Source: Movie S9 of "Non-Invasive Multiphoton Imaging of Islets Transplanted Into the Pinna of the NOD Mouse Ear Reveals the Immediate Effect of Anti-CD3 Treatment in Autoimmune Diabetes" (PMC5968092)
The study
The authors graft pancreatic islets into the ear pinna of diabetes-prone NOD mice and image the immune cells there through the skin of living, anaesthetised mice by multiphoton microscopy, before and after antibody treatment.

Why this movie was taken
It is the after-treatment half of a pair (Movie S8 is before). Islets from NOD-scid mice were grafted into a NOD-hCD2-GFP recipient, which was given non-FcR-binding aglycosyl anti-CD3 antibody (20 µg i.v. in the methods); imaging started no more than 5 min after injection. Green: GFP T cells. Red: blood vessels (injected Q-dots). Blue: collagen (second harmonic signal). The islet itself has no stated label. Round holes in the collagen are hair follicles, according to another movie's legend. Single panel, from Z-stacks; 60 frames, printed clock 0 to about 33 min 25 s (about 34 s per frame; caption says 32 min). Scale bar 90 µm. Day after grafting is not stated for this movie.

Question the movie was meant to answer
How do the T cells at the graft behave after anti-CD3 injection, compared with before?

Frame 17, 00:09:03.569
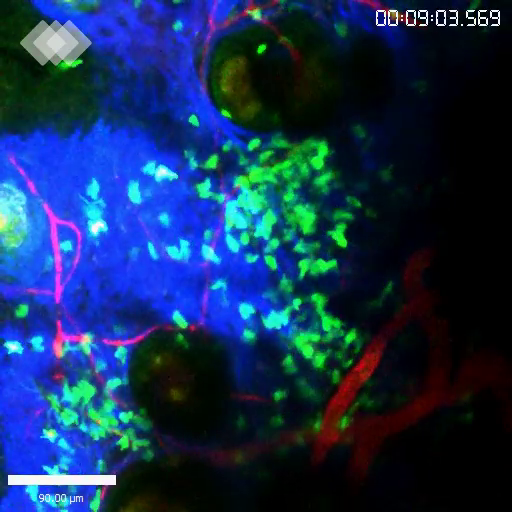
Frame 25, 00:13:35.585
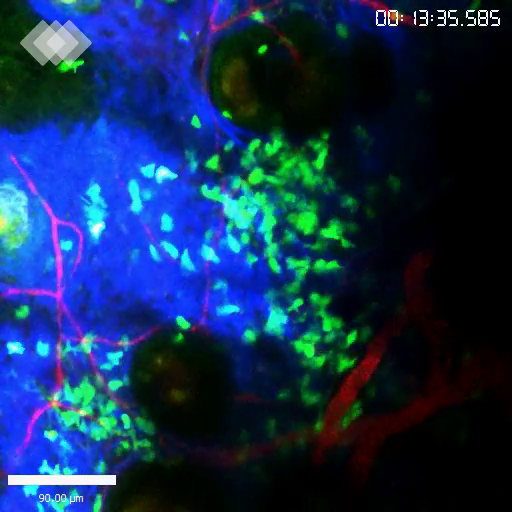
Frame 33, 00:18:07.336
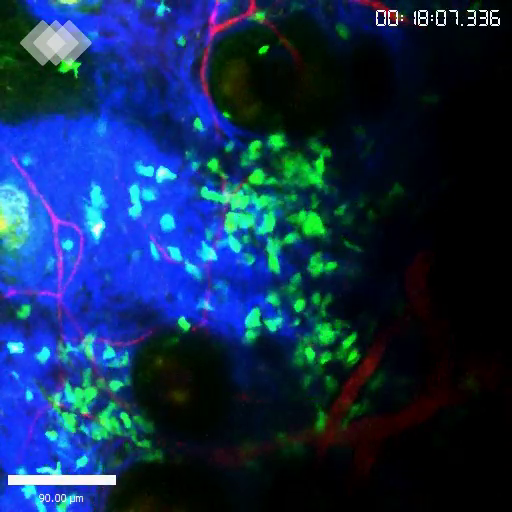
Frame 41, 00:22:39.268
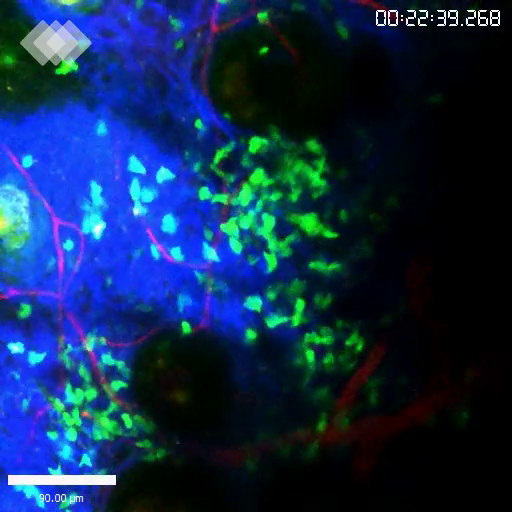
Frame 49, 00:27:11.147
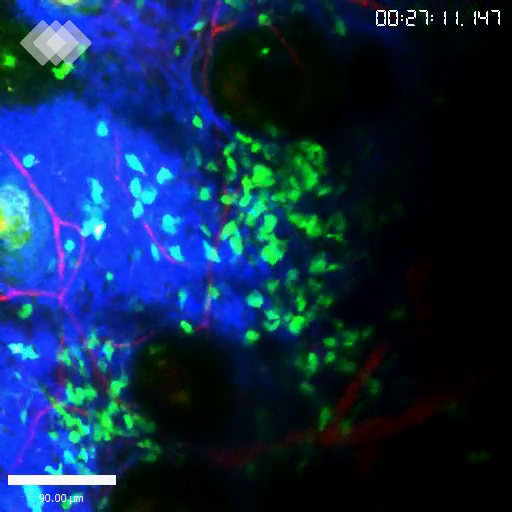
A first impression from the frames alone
Two T cells leave by the same route about 20 minutes apart. Frames: one cell leaves at about 10 min, crosses collagen at about 3-4 µm/min, overlaps the vertical capillary, then passes and stops beyond it. A second cell starts along the same course near 30 min, reaching about 6 µm/min. Inference: a collagen gap, a chemokine or perivascular matrix may form an exit track. Two cells are too few to exclude coincidence.

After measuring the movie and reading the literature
Two T cells share a short path
After anti-CD3, one immune cell crawled out of the cluster around an islet graft and about 20 minutes later a second paused near where the first had been and set off the same way, but this is one pair in one movie and shared directions are no more common there than chance predicts.

Two T cells near the graft did move along partly overlapping lines, but this is one pair in one movie, and the tests for a common exit route did not support one.

When anti-CD3 reaches the graft, cells that had been still begin to crawl. In the same field before treatment no track of 124 moved more than 15 µm; afterwards 33 of 272 did. The same tracker finds 18 of 20 artificial moving cells placed in the earlier movie.

Cell A starts at the collagen edge of the aggregate and makes a straight run of 44 µm in 12.5 min, passing over the thin capillary. Cell B comes from slightly lower, moves to within about 6 µm of where A began, waits nine minutes, and from 29.5 min runs 18 µm the same way. Headings differ by about 20 degrees and paths by 3-8 µm. Drift is about 3 µm, so the movement is real.

The description needs trimming. B ends about 17 µm short of the capillary, so only about 20 µm of route is shared. A does not clearly stop beyond the vessel: it merges with a faint object already there, and later one body separates and moves on. Another cell travels beside the capillary, across A's course.

Is the overlap more than chance? Of 24 pairs using the same spot at least five minutes apart, 4 went the same way, against 4.0 expected (p=0.58). A narrower test asked whether a later cell leaving a spot used earlier goes the same way: 2 of 4 did, against 0.65 expected (p=0.12), weakening to p=0.39 at a wider radius. That leans towards a shared route but is too few to show it. The other graft had too few movers to test.

The causes are untested. A crosses the capillary and does not follow it. Fibre direction cannot be read because collagen signal is saturated along the path. The movie is a projection, so the two paths may lie at different depths.

The paper reports and plots the rise in speed, including for this experiment; I found nothing there on exit routes, including in Supplementary Figures 1 and 2. T cells following matrix fibres in inflamed dermis are established, as are pauses alternating with straight runs and shared perivascular tracks in spleen. Most likely two newly mobile cells happened to overlap; a small local gap in the collagen remains possible.

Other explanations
1) Shared tissue geometry, such as a gap or loose corridor in collagen above the lower follicle (about 25%, inferred). For: same pause site and heading; test 2 leans this way. Against: test 1; blue (SHG) texture along the path is weakly oriented (coherence 0.20-0.49, 26-78 degrees, not consistently along the path), but blue is saturated in up to 66% of the patches, so it cannot decide.
2) Chemokine or perivascular cue (about 5%). A crosses the capillary and does not follow it; B never reaches it. A third cell does run beside it. No chemokine readout.
3) Trail left by A (about 2%). No evidence either way.
4) Drift or z-shift artefact (about 3%). Landmarks move about 3 µm, the cells 18-44 µm.
Depth cuts across all of these: the movie is a Z projection. A's mean green falls from 210 to 103 as it crosses, which suggests a depth change; B at x237 (210) matches A at x230-235 (about 210), so different depths over the shared part are neither shown nor excluded.

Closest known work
Nearest: PMC5063845 (review, opened at keywords): Th1 motility in inflamed dermis closely follows ECM fibres, with apparently random direction overall; it also cites neutrophil chemokine trails guiding CD8 cells. Same kind of tissue; no islet graft or anti-CD3. What is left as new is only one overlapping pair, not shown to be a route.
PMC5968092 (source, opened): same movie, rise in motility; no routes.
PMC5647329 (opened at keywords): T cells in inflamed lung alternate confined and straight motion, with vessels supporting straight runs; resembles B's pause then run; different organ.
PMC7237890 (opened at keywords): perivascular T-tracks in spleen, a true shared route along vessels; here A crosses a vessel.
PMC4600956 (opened at keywords): collagen orientation, spacing and density control CD8 T cell migration in tumour stroma.
PMC2276041 (opened at keywords): T cell contact guidance and squeezing through existing matrix gaps.
PMC7393769 (abstract only): fibronectin controls CD4 T cell migration in inflamed skin.

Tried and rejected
A first run-pair test (1 of 7 parallel, p=0.74) missed the A-B pair because each track contributed only its fastest run; replaced by checks. Radial change from a guessed aggregate centre was mixed in sign, so no outward bias is claimed. S6/S7 have few movers and S7 shows drawn tracks, so their zero pairs carry little weight. Fibre orientation cannot be read where blue is saturated. Not possible here: depth of the two paths, fibre mapping, chemokine blockade, more grafts. Searches found no report of this exact event, which is weak evidence.

